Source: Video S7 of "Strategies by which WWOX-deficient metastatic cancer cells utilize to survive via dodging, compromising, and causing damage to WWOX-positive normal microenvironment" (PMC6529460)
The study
The authors ask how cells lacking the tumour suppressor protein WWOX behave when they meet WWOX-positive cells. Two cell populations are seeded in the two chambers of a culture-insert; the insert is removed, leaving a cell-free gap of about 500 µm, and the cells are filmed by time-lapse microscopy.

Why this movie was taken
It tests the role of MEK/ERK signalling. WWOX-negative human breast cancer cells (MDA-MB-231, left) face WWOX-positive mouse fibroblasts (L929, right). According to the legend, the MEK inhibitor U0126 (apparently 10 µM; the unit is garbled in the source) was added to the coculture, so to both sides, for 4 h and washed out before filming. The main text gives 40 min for a related pre-treatment, so the exposure time is uncertain. Single greyscale transmitted-light view, with no fluorescent marker. The legend states one picture per 10 min; there is no printed clock or scale bar, and the total duration is not stated for this movie.

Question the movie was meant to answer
After MEK inhibitor treatment, how do the cells on each side move, singly or as a group and in which direction, what happens if the two sides approach each other, and do any cells die?

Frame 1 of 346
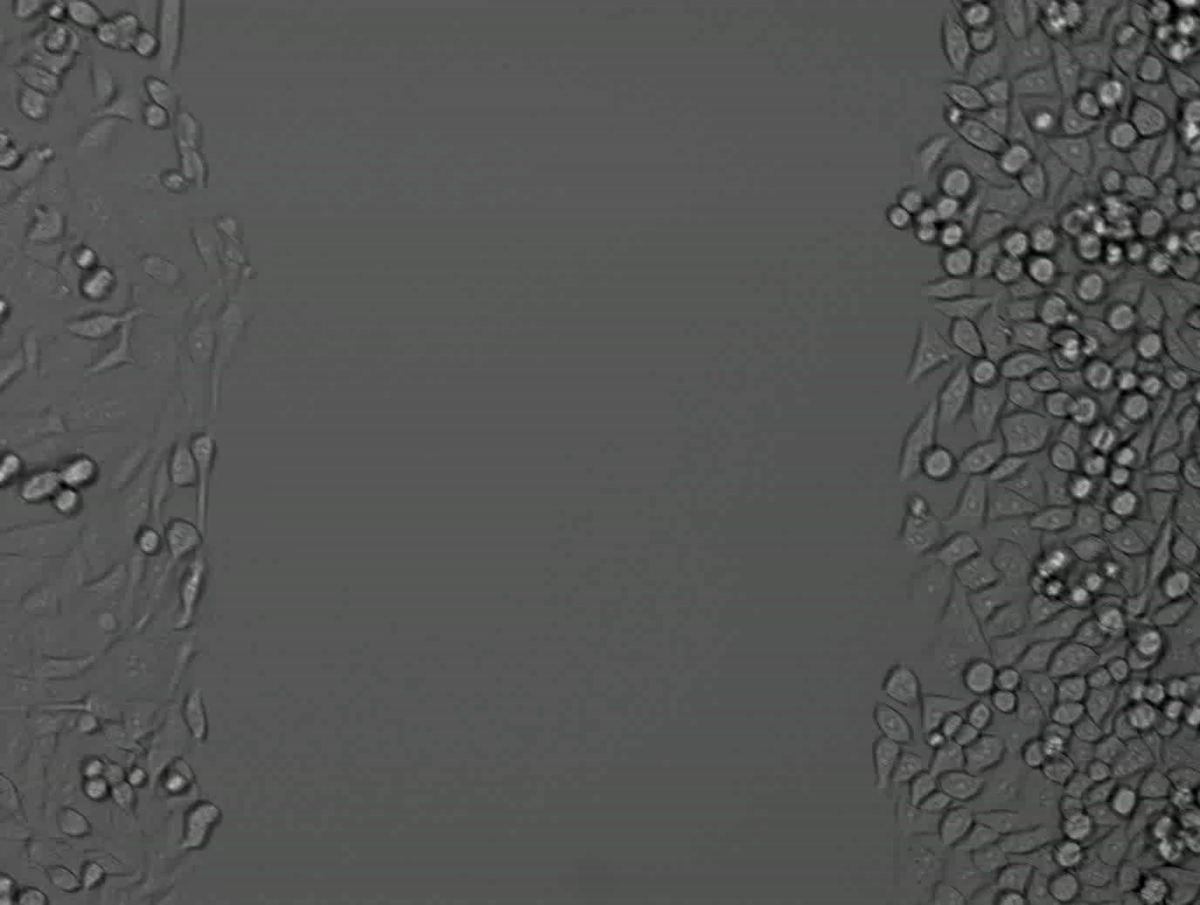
Two cell populations face each other across an empty strip of substrate left by the culture insert. Human MDA-MB-231 breast cancer cells, WWOX-negative, lie on the left, with WWOX-positive mouse L929 fibroblasts opposite. Losing neighbours on one side normally prompts edge cells to extend actin-driven lamellipodia, build new adhesions and crawl into free space. ERK, activated by MEK, supports this by promoting protrusion and adhesion turnover, and it also drives division. MDA-MB-231 cells are known to carry KRAS and BRAF mutations that keep this pathway active. U0126 blocks MEK reversibly, so after washout ERK may recover during filming; and because both sides were treated, a changed response cannot be assigned to one population from this movie alone.

At the start, neither side has invaded the gap. The cancer cells are sparse, flat and elongated, and many edge cells lie parallel to the former insert wall, so they are not yet clearly polarised toward the gap. The fibroblasts are far more crowded, spindle-shaped to polygonal, with only short protrusions at their margin. Many rounded cells sit among them; these could be dividing, poorly attached or dying. The clusters of small, refractile bodies are probably dead or damaged cells already present before any contact between the populations.

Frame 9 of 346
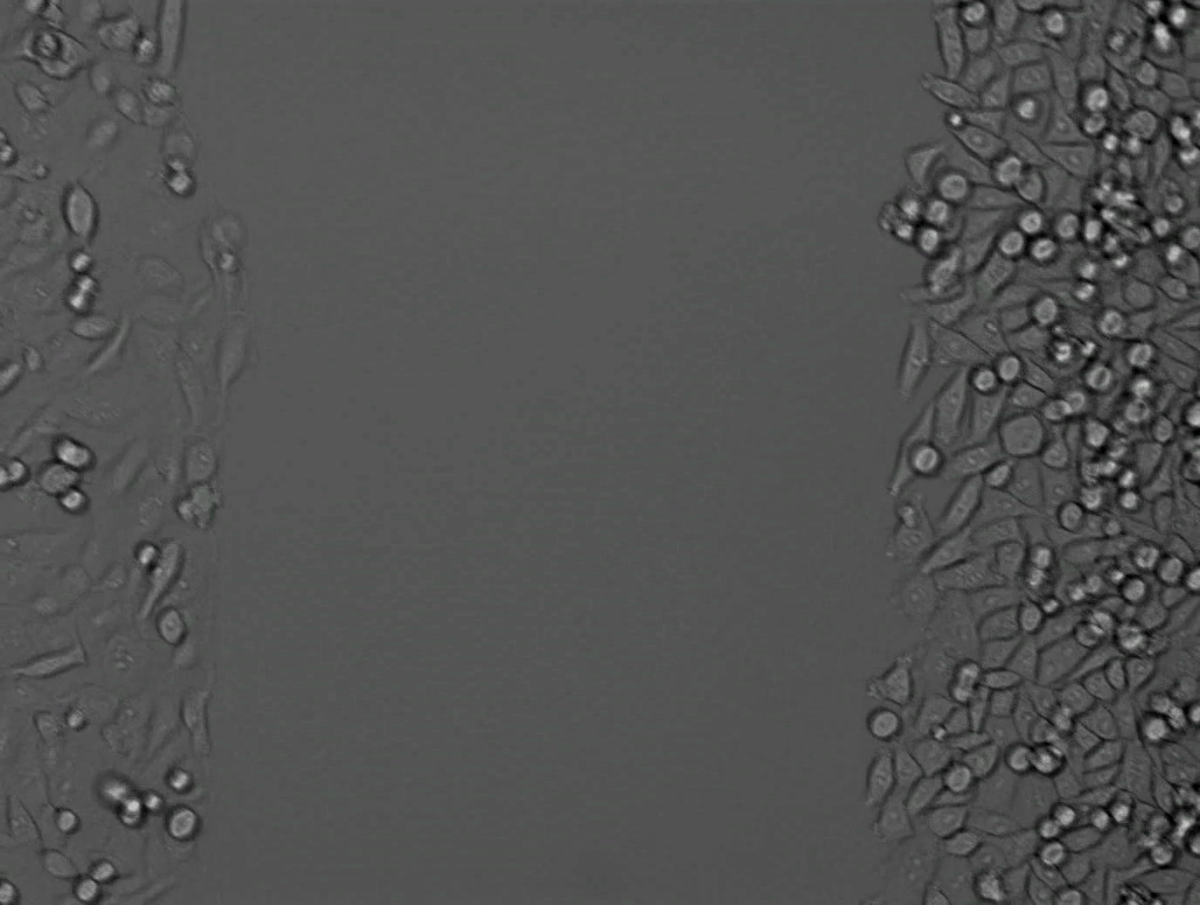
Over about 80 minutes both populations remodel their shape and attachment more than they migrate, and the gap stays open. The fibroblast front creeps about 5–15 µm forward, as edge spindle cells extend or tilt pointed processes into free space while keeping contact with those behind. The cancer cells make no net advance: some edge cells shorten or round up, and one becomes irregular and ruffled or blebbed.

Some of the rounded fibroblasts are viable and probably completing mitosis. One beneath the protruding edge cluster loses its round outline, elongates and becomes lumpy, and another lower on the front stretches into a dumbbell; cortical tension rising at the poles and furrow would do this during cytokinesis, although the first could instead be starting to spread. A neighbour in the cluster turns irregular but stays there, so blebbing and death cannot be separated yet. Lower on the front, a spread fibroblast rounds up, possibly entering mitosis. This slow start could reflect residual MEK inhibition or ordinary recovery after insert removal. The populations remain far apart, so these changes precede any contact.

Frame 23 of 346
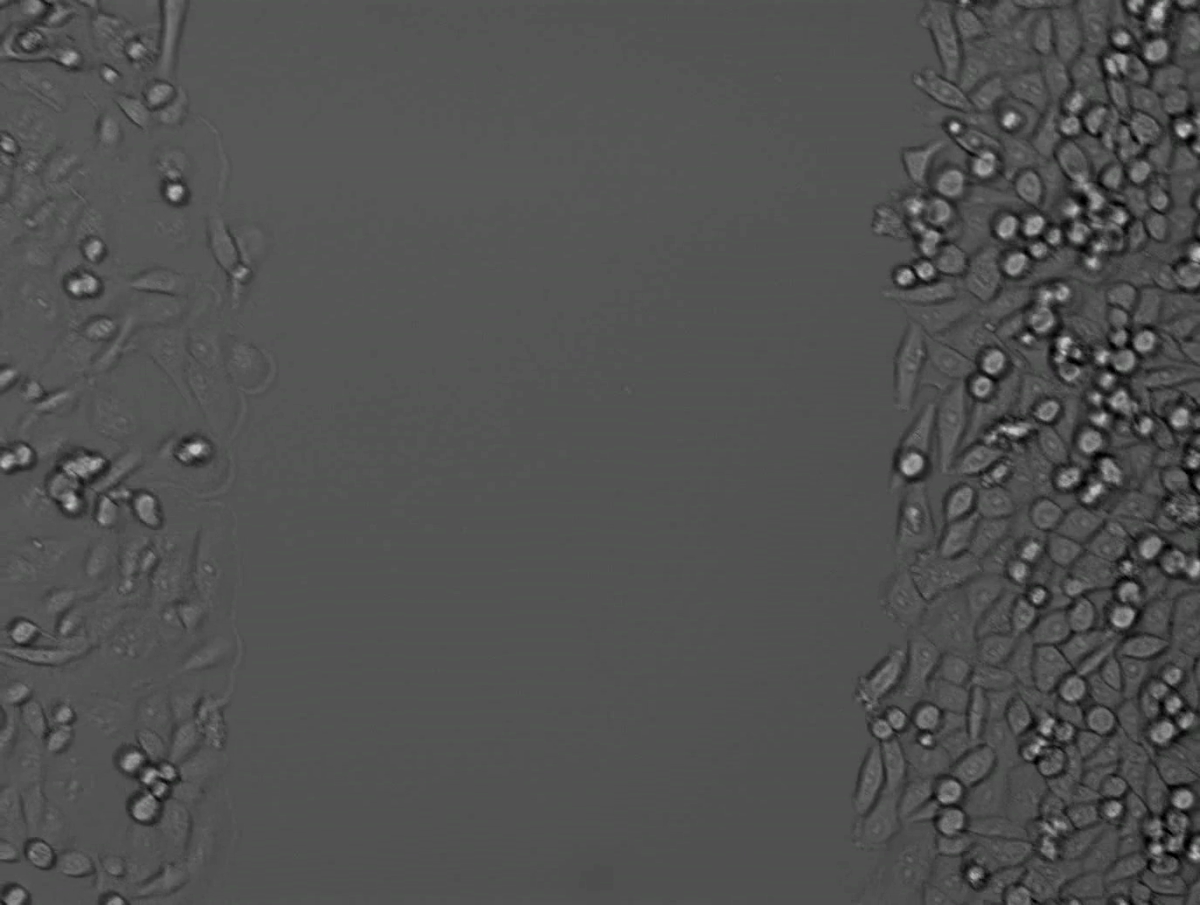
Both populations are still cycling, and the cancer cells now spread more clearly into free space. MDA-MB-231 edge cells extend broad, very thin lamellae, one fan-shaped, probably driven by Arp2/3-branched actin, while most cell bodies lag; the margin gains at most about 15 µm in 140 minutes. The fibroblast front advances only about 5 µm, its spindle cells holding position along the edge.

The stretched, lumpy fibroblast beneath the edge cluster becomes two compact round cells within about 20 minutes, as does the dumbbell-shaped one lower down, which supports division. The lower-front fibroblast that had rounded up stays round for over an hour, then also becomes two adjoining round cells. Cells dividing now probably passed their ERK-dependent G1 step before or despite treatment, so this says little about MEK recovery. The ruffled cancer cell rounds, becomes a pair, stretches into linked lobes, then compacts again, probably dividing. Deeper among the fibroblasts, a large cell rounds and gives way to lumpy bodies; blebbing after division or apoptosis could explain this.

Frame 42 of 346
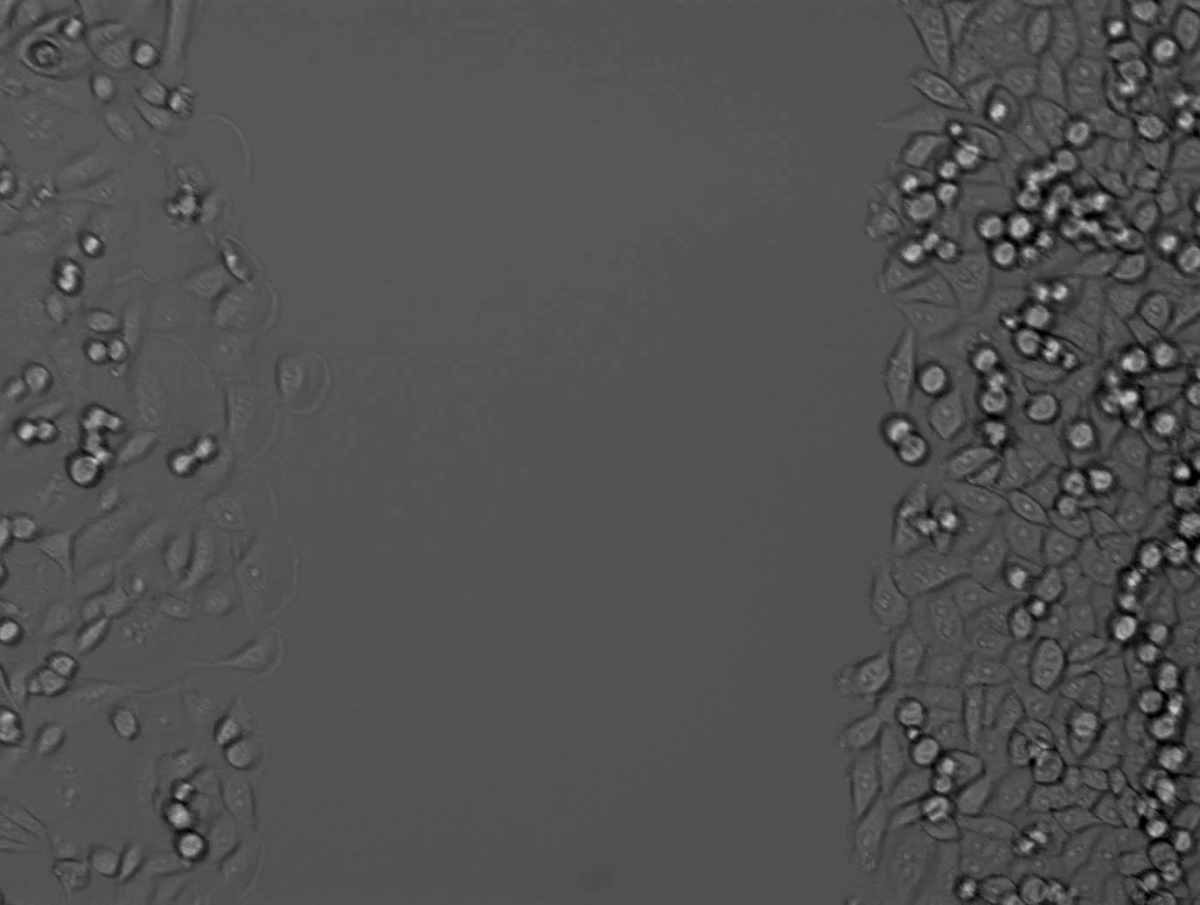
The cancer cells now polarise and begin to migrate as a loose, broad front. Over about 190 minutes the middle and lower MDA-MB-231 margin gains roughly 30 µm, and most moving cells near it head into the gap. They do so without forming a sheet: the fan-shaped cell carries its body some 35 µm ahead and pulls clear behind a crescent lamella, while another trails a narrow tail, so protrusion is being matched by adhesion and rear retraction. The upper margin gains only about 5 µm. ERK recovery after washout could contribute, but its activity is not measured.

The fibroblast edge gains only about 5–10 µm. One edge fibroblast has stayed round since the start, over six hours, probably through poor attachment or arrest; the spindle beneath it now rounds up, so two round bodies overlap there. Another rounds, becomes lumpy within about 40 minutes and leaves two small bright bodies that do not respread, from division with poor reattachment or from death.

An upper-edge cancer cell also turns lumpy, perhaps through blebbing or apoptosis. The compact cancer pair is still unspread. The populations remain far apart, so contact cannot explain these changes.

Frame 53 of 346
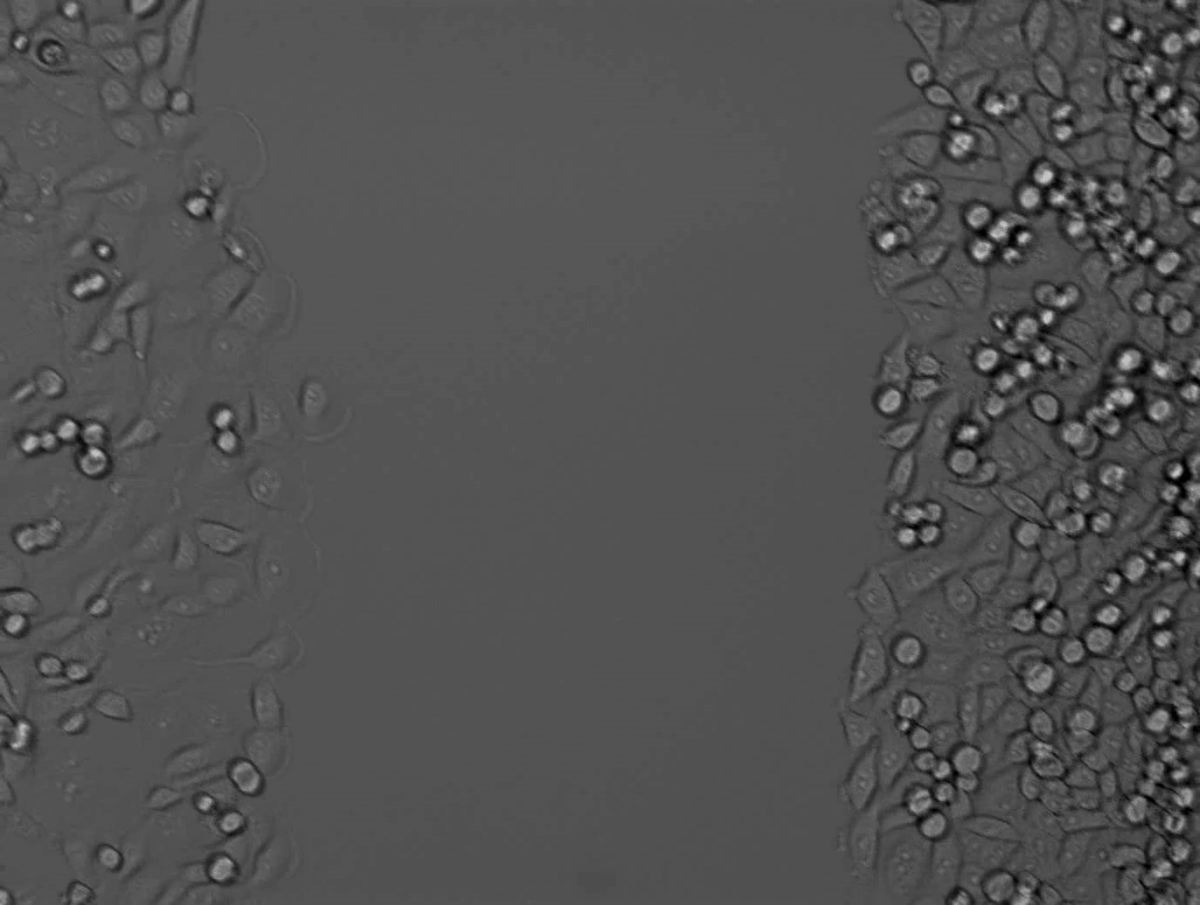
Both edges now advance, the cancer cells about twice as fast as the fibroblasts. Over about 110 minutes the leading MDA-MB-231 cell moves roughly 20–25 µm farther, ahead of the rest, and its crescent lamella swings obliquely along the gap. Behind it, neighbours extend thin lamellae and bring their bodies forward, and the tailed cell advances with its rear still anchored; the margin as a whole gains about 10–15 µm. Most cells near it share a heading into the gap, so free space or a common cue probably biases them, while the leader's swing shows each can still steer for itself.

The fibroblast edge gains only about 5 µm and renews itself by division. A round cell just behind it splits in two and both daughters start to flatten. At the edge, the spindle that had rounded beneath the long-rounded cell divides, and its daughters elongate while that cell stays round. Lower down, another cell rounds up beside the two small bright bodies and splits, leaving a cluster of four, so at least part of this cluster is dividing rather than dying. A spread fibroblast has just rounded farther down.

The upper-edge cancer cell condenses into a compact, refractile body, possibly dying. The populations have not met.

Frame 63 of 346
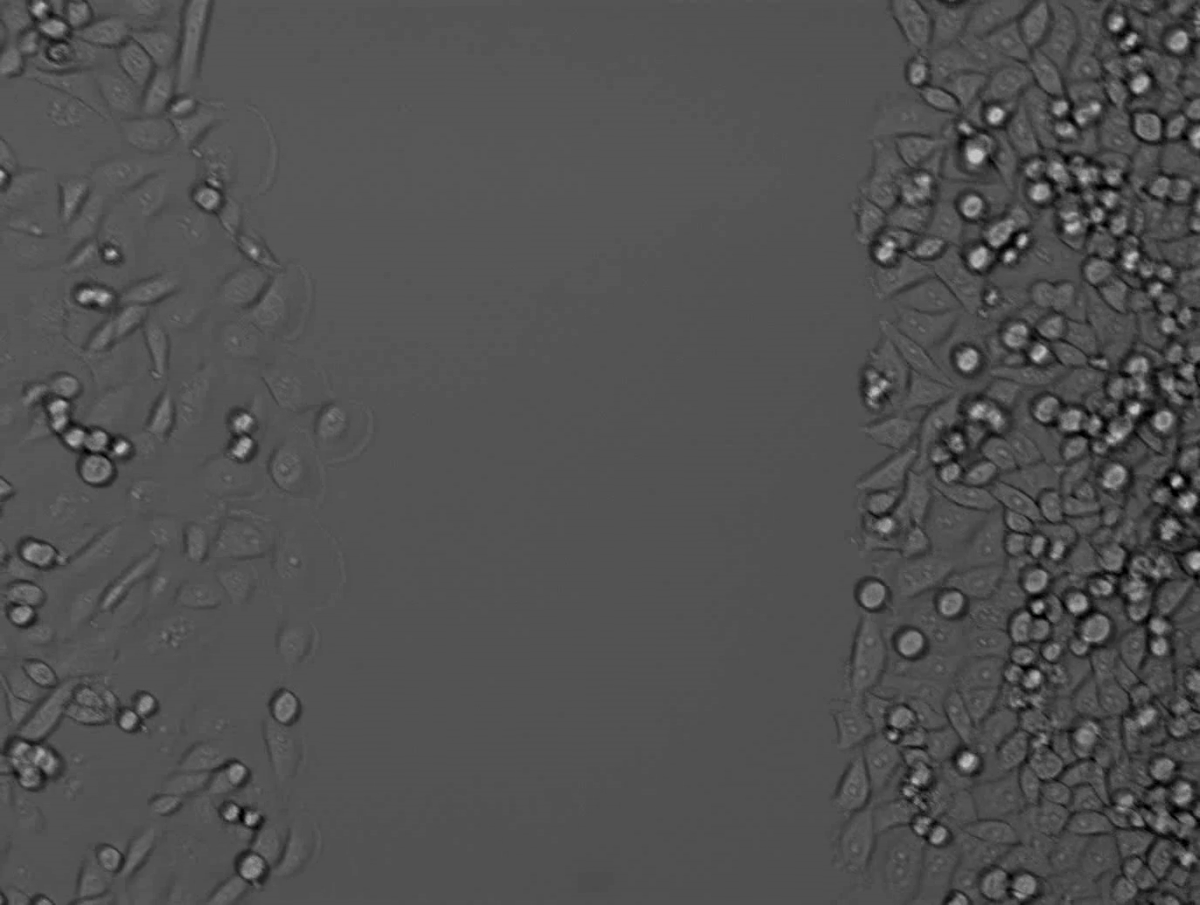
The cancer front keeps advancing, and some cells now complete the rear-release step of crawling. Over about 100 minutes the tailed MDA-MB-231 cell loses its trailing process and its body shortens and moves forward, as expected when old adhesions let go and actomyosin contracts. The leader travels roughly 20–30 µm obliquely, and neighbours all along the margin extend lamellae 10–20 µm farther, most heading into the gap. A flat edge cell rounds up, probably entering mitosis, which briefly halts crawling. The compact pair shifts but stays unspread.

The fibroblast edge gains about 5–10 µm, more in its middle part, while cells turn over within it. The edge cell that had stayed round since filming began breaks into lumpy bodies within about 30 minutes, favouring death after more than nine hours of failed attachment or arrest, although the cancer cells are still about 400 µm away. In the lower cluster of four bodies two cells flatten, as daughters would, while the rest stay compact. Farther down, two spread fibroblasts round up, possibly for division.

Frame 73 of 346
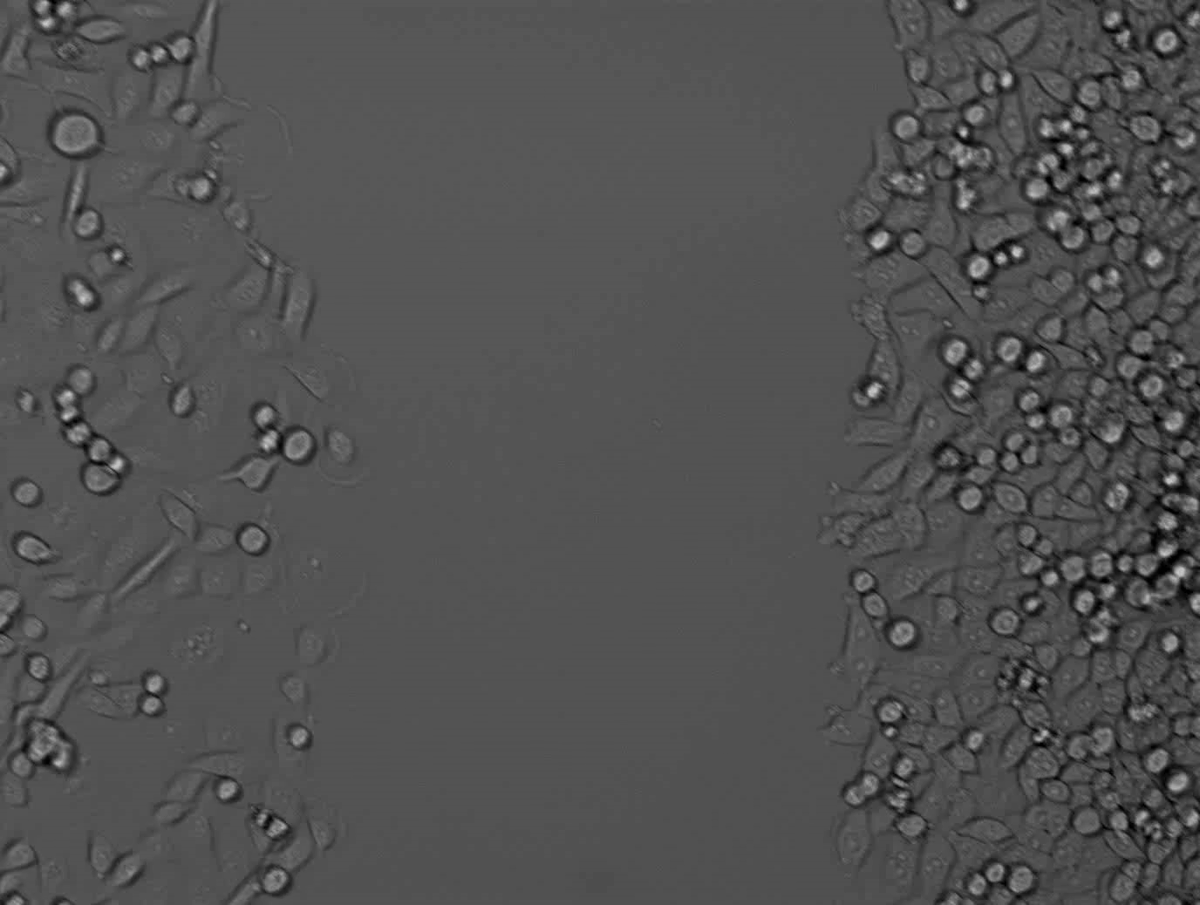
The cancer front keeps moving while several of its cells divide or repolarise, and the fibroblasts push outward in places. Over about 100 minutes the MDA-MB-231 margin gains another 10–15 µm along its whole length. The leading cell slides roughly 20 µm, mostly along the gap, and its crescent lamella shifts to one side. Another edge cell loses its broad lamella and elongates parallel to the margin. The edge cell I suspected was entering mitosis splits within about 20 minutes, and one daughter appears to flatten. Three other cancer cells, one unusually large and possibly polyploid, retract and round up, as before mitosis. Because such cells stop crawling, the continued advance must come from their interphase neighbours. The compact pair stays unspread.

At the fibroblast edge, one group respreads into a broad, ruffled protrusion and gains about 20–30 µm locally, while another cell's edge becomes ruffled or blebbed. Renewed Rac-driven actin assembly is a plausible cause, but blebbing cannot be excluded. A round edge fibroblast becomes two small round cells, supporting division. A lumpy cluster nearby instead compacts into refractile bodies, favouring death. The populations remain far apart.

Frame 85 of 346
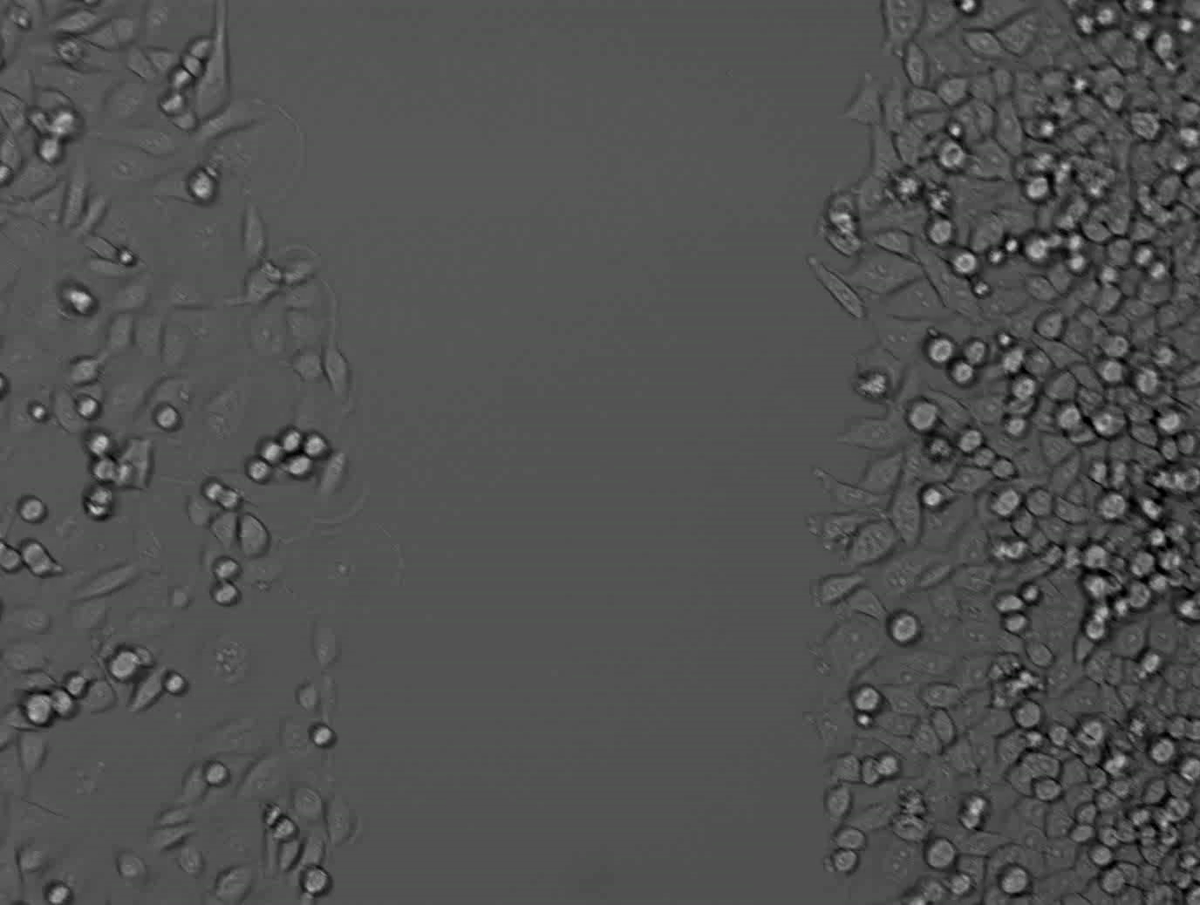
Division and respreading now drive much of the change at the cancer edge. Over about 120 minutes, two MDA-MB-231 edge cells, including the one that had turned parallel to the margin, round up, split and flatten again, sending out lamellae within roughly 20–60 minutes of division. Such quick respreading suggests their adhesion and actin machinery works well after washout. The unusually large cell stays round for about 90 minutes, becomes three-lobed, then breaks within 10 minutes into several bodies; multipolar cytokinesis of a polyploid cell fits best, though fragmentation is not excluded. The rounded cells near the leader become a tight, unspread cluster, partly through division. The leader gains little ground, while a neighbour below advances its body about 20 µm behind a broad lamella.

The fibroblast edge gains about 10–20 µm: one spindle cell pushes into free space and a round pair flattens, supporting recent division. Two bright edge bodies become lumpy without respreading; a flat cell shows beneath one, so it may be dying or may be debris carried on a living cell. Another cell rounds up and has not divided, and one lower down has now stayed round for over five hours. The populations remain several hundred micrometres apart, so contact is not the trigger.

